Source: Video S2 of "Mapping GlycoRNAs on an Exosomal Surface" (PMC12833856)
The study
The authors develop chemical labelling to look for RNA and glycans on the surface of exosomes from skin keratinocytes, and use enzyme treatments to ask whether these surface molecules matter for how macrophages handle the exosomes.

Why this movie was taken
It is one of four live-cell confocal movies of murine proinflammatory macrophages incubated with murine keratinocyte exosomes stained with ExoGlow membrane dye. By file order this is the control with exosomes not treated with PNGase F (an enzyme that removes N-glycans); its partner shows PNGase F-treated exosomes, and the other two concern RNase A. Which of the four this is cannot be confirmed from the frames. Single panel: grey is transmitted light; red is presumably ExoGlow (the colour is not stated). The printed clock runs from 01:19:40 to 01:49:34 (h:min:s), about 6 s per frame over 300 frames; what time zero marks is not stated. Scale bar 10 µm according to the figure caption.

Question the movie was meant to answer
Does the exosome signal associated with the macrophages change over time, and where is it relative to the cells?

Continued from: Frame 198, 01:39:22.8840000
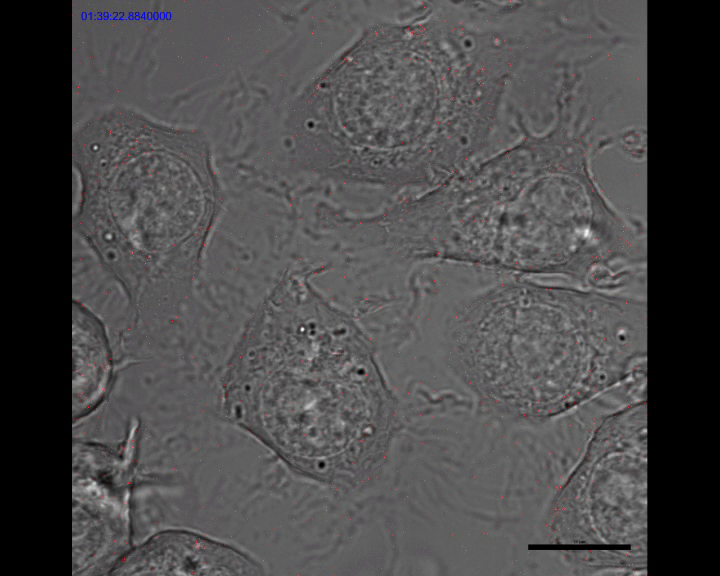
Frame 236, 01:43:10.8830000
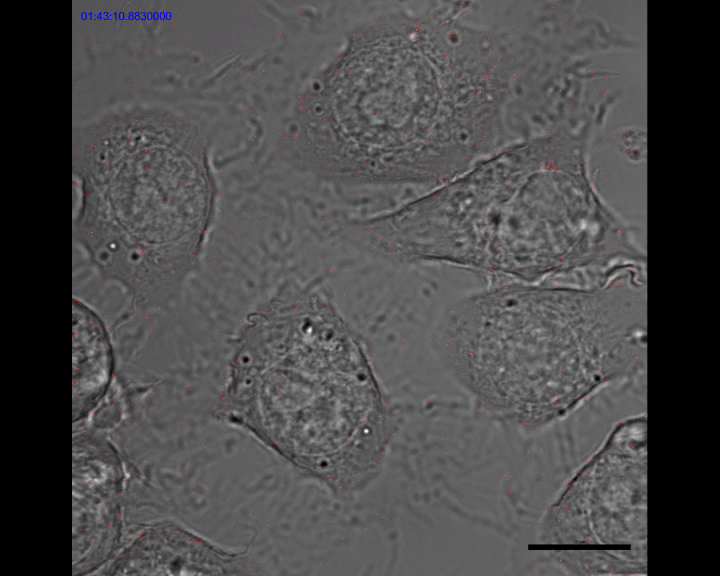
The upper-right macrophage now holds a compact ExoGlow cluster beside the upper edge of its nucleus, present from about 01:39:34 through every later view to 01:43:10. Its perinuclear place is where endosomes commonly gather, so this is the best candidate so far for internalised exosomes, although membrane above or below the nucleus could look the same. The upper cell keeps a patch at its top margin on a vesicle-like spot, the bottom cell gains one, and thin outlines mark all the main cells. The central cell's vesicle-like spot is now a bright droplet with little dye. Cytoplasm elsewhere stays dim.

The lower-left macrophage carries one ruffle through several shapes: its blade splays into spikes by 01:39:58, curves into a loop by 01:41:16, straightens into a long fold by 01:41:52, then largely collapses within the next 42 s. Branched actin probably keeps rebuilding this fold until disassembly wins. The upper-right cell reopens its tuft into a small ring at 01:40:40, which crumples and fades, while the central cell raises a short-lived ridge over its upper surface. I see no cup seal. By 01:43:10 the bottom cell has spread a thin sheet and a wavy fold has risen where the two right-hand cells meet.

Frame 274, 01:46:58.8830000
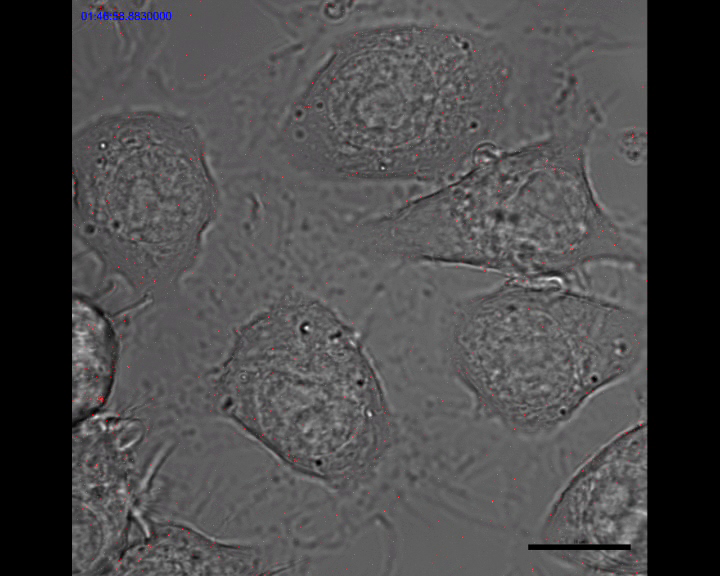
The left-edge macrophage now shows the strongest cell-associated ExoGlow. The dye gathers in clusters within its outline from about 01:43:34, brightens until about 01:46:15, then dims; by 01:46:22 one compact cluster lies near its lower right margin and remains at 01:46:58. Endosomes carrying several exosomes could look like this, but vesicles bound above or below the plane remain possible, as does dye aggregate. The upper-right cell keeps its perinuclear cluster, somewhat dimmer, to 01:46:58, so a second cell holds dye for minutes at one place. Thin outlines continue around the other cells, while the upper cell's top-margin patch fades.

The lower-left macrophage spreads from a rounded shape: its dark, smooth edge gives way by 01:45:04 to granular, flatter cytoplasm, while a ruffle along its margin breaks into spikes. Cortical tension probably relaxes as adhesion returns. A fold on the border between the upper and upper-right cells curls into a small ring by 01:46:22, which persists without visibly sealing.

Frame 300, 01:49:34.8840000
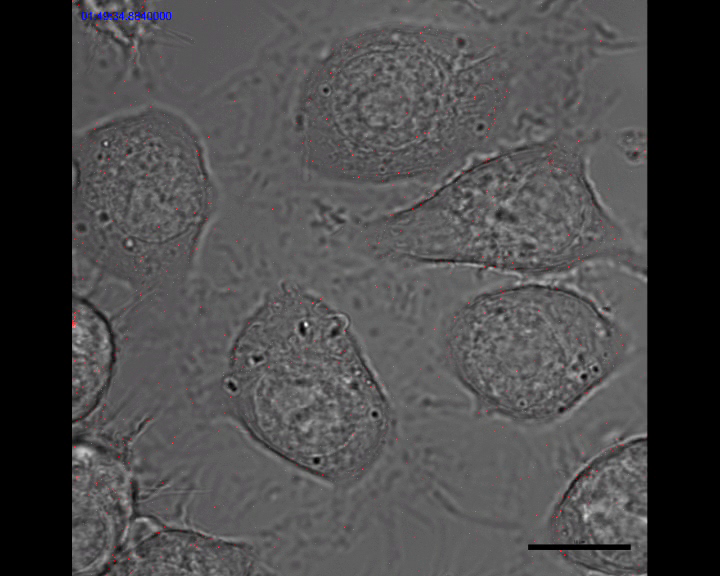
The macrophages end by withdrawing again. The lower-left cell reverses its recent spreading: between about 01:47:52 and 01:48:16 its granular edge becomes a smooth, dark-rimmed dome, and its broad blades give way to thin spikes, some probably retraction fibres. The lower-right cell pulls in its pointed right end, mostly after 01:48:40. Actomyosin contraction with weakened adhesion would fit both. The ring beside the upper-right cell goes by 01:47:52 without leaving a clear vacuole, and the fold between the two right-hand cells swings upright, shrinks and is gone by 01:49:10, so neither shows fluid capture.

In the left-edge cell, the compact ExoGlow cluster breaks up by 01:47:22. A brighter one appears in the upper interior at 01:49:10 and lies against the field edge at 01:49:34. Exosome-bearing endosomes moving through focus could do this, but I cannot follow one cluster throughout. The upper-right cell's perinuclear cluster is still in place, about ten minutes after it appeared. Thin outlines persist around all the main cells: the border between the upper and upper-right cells remains several times brighter than in the first minute, while cytoplasm and nuclei stay dim. Exosomes, or dye from them, thus end mainly at the surface, with few possible internal stores.

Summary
Proinflammatory macrophages sample their surroundings by raising actin-driven membrane folds, and in other systems they bind exosomes and carry them inward through endosomes. Here folds turned over within 12-40 s while ExoGlow, the exosome membrane dye, slowly collected on the cells. At 01:19:40 it marked only a few lasting sites, by the left nucleus and on the lower-right cell's lower margin. From about 01:24 it traced cell margins, by 01:25:34 clearly, and near 01:32 the field was about four times brighter than at the start, substrate included. Total signal then fell, mainly on the substrate, as its fibres blurred. Meanwhile one droplet ran back and forth along the left cell's periphery, probably by motor transport; two cells flattened by 01:27:16; three rounded up by 01:37:04 while two neighbours raised cup-like ruffles that folded down by 01:39:22; and the lower-left cell spread and contracted again by 01:48:16. Compact clusters lasted beside the upper-right nucleus from about 01:39:34 and recurred in the left-edge cell from about 01:43:34.

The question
Yes: the cell-associated signal increases, and most of it lies at cell margins. Each frame shows only flickering dots, but over successive frames they outline the main cells. The border between the upper and upper-right cells rises from about 0.4 to a peak near 2.5 (arbitrary units) and ends near 1.6, so a gain remains after the diffuse peak passes. The later fall probably reflects the plane rising off the glass, with bleaching possible. Few clusters are candidates for internalised exosomes, and one plane cannot confirm them. In the movies listed as PNGase F- and RNase A-treated, no such outlines form and the signal stays low; in the other untreated movie they grow strongly. That pattern fits this being the untreated control and surface N-glycans aiding attachment, but it is one field per condition, with unknown display settings. In endothelial cells, PNGase F treatment of stromal-cell vesicles roughly halved uptake [PMC9455930].

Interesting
1. ExoGlow forms near-continuous membrane outlines, not just spots. Dense surface binding would do this, but so would dye passing into the macrophage membrane; lipophilic dyes can reach cells without any vesicles [PMC5699187]. I am confident of the outlines, unsure of their cause. Protein-tagged exosomes, dye-only controls and surface quenching would separate these.

2. Large ruffles mostly collapsed without a visible vacuole, including the arch at 01:23:52 and the cups by 01:39:22, and dye gathered on membrane without visible fluid capture. In RAW264 macrophages too, many induced cups do not become typical macropinosomes [PMC8203412]. I am moderately confident of the collapses, less so that none sealed. Fast z-stacks with fluorescent dextran would test it, with EIPA as an inhibitor.

3. The lasting clusters formed in a minority of cells, and cells rounded and spread independently. Uptake may depend on cell state, but one of the two clearest cells is cropped, and autofluorescence or dye aggregates could contribute. Lysosome co-labelling, unlabelled controls and per-cell counts would distinguish these.

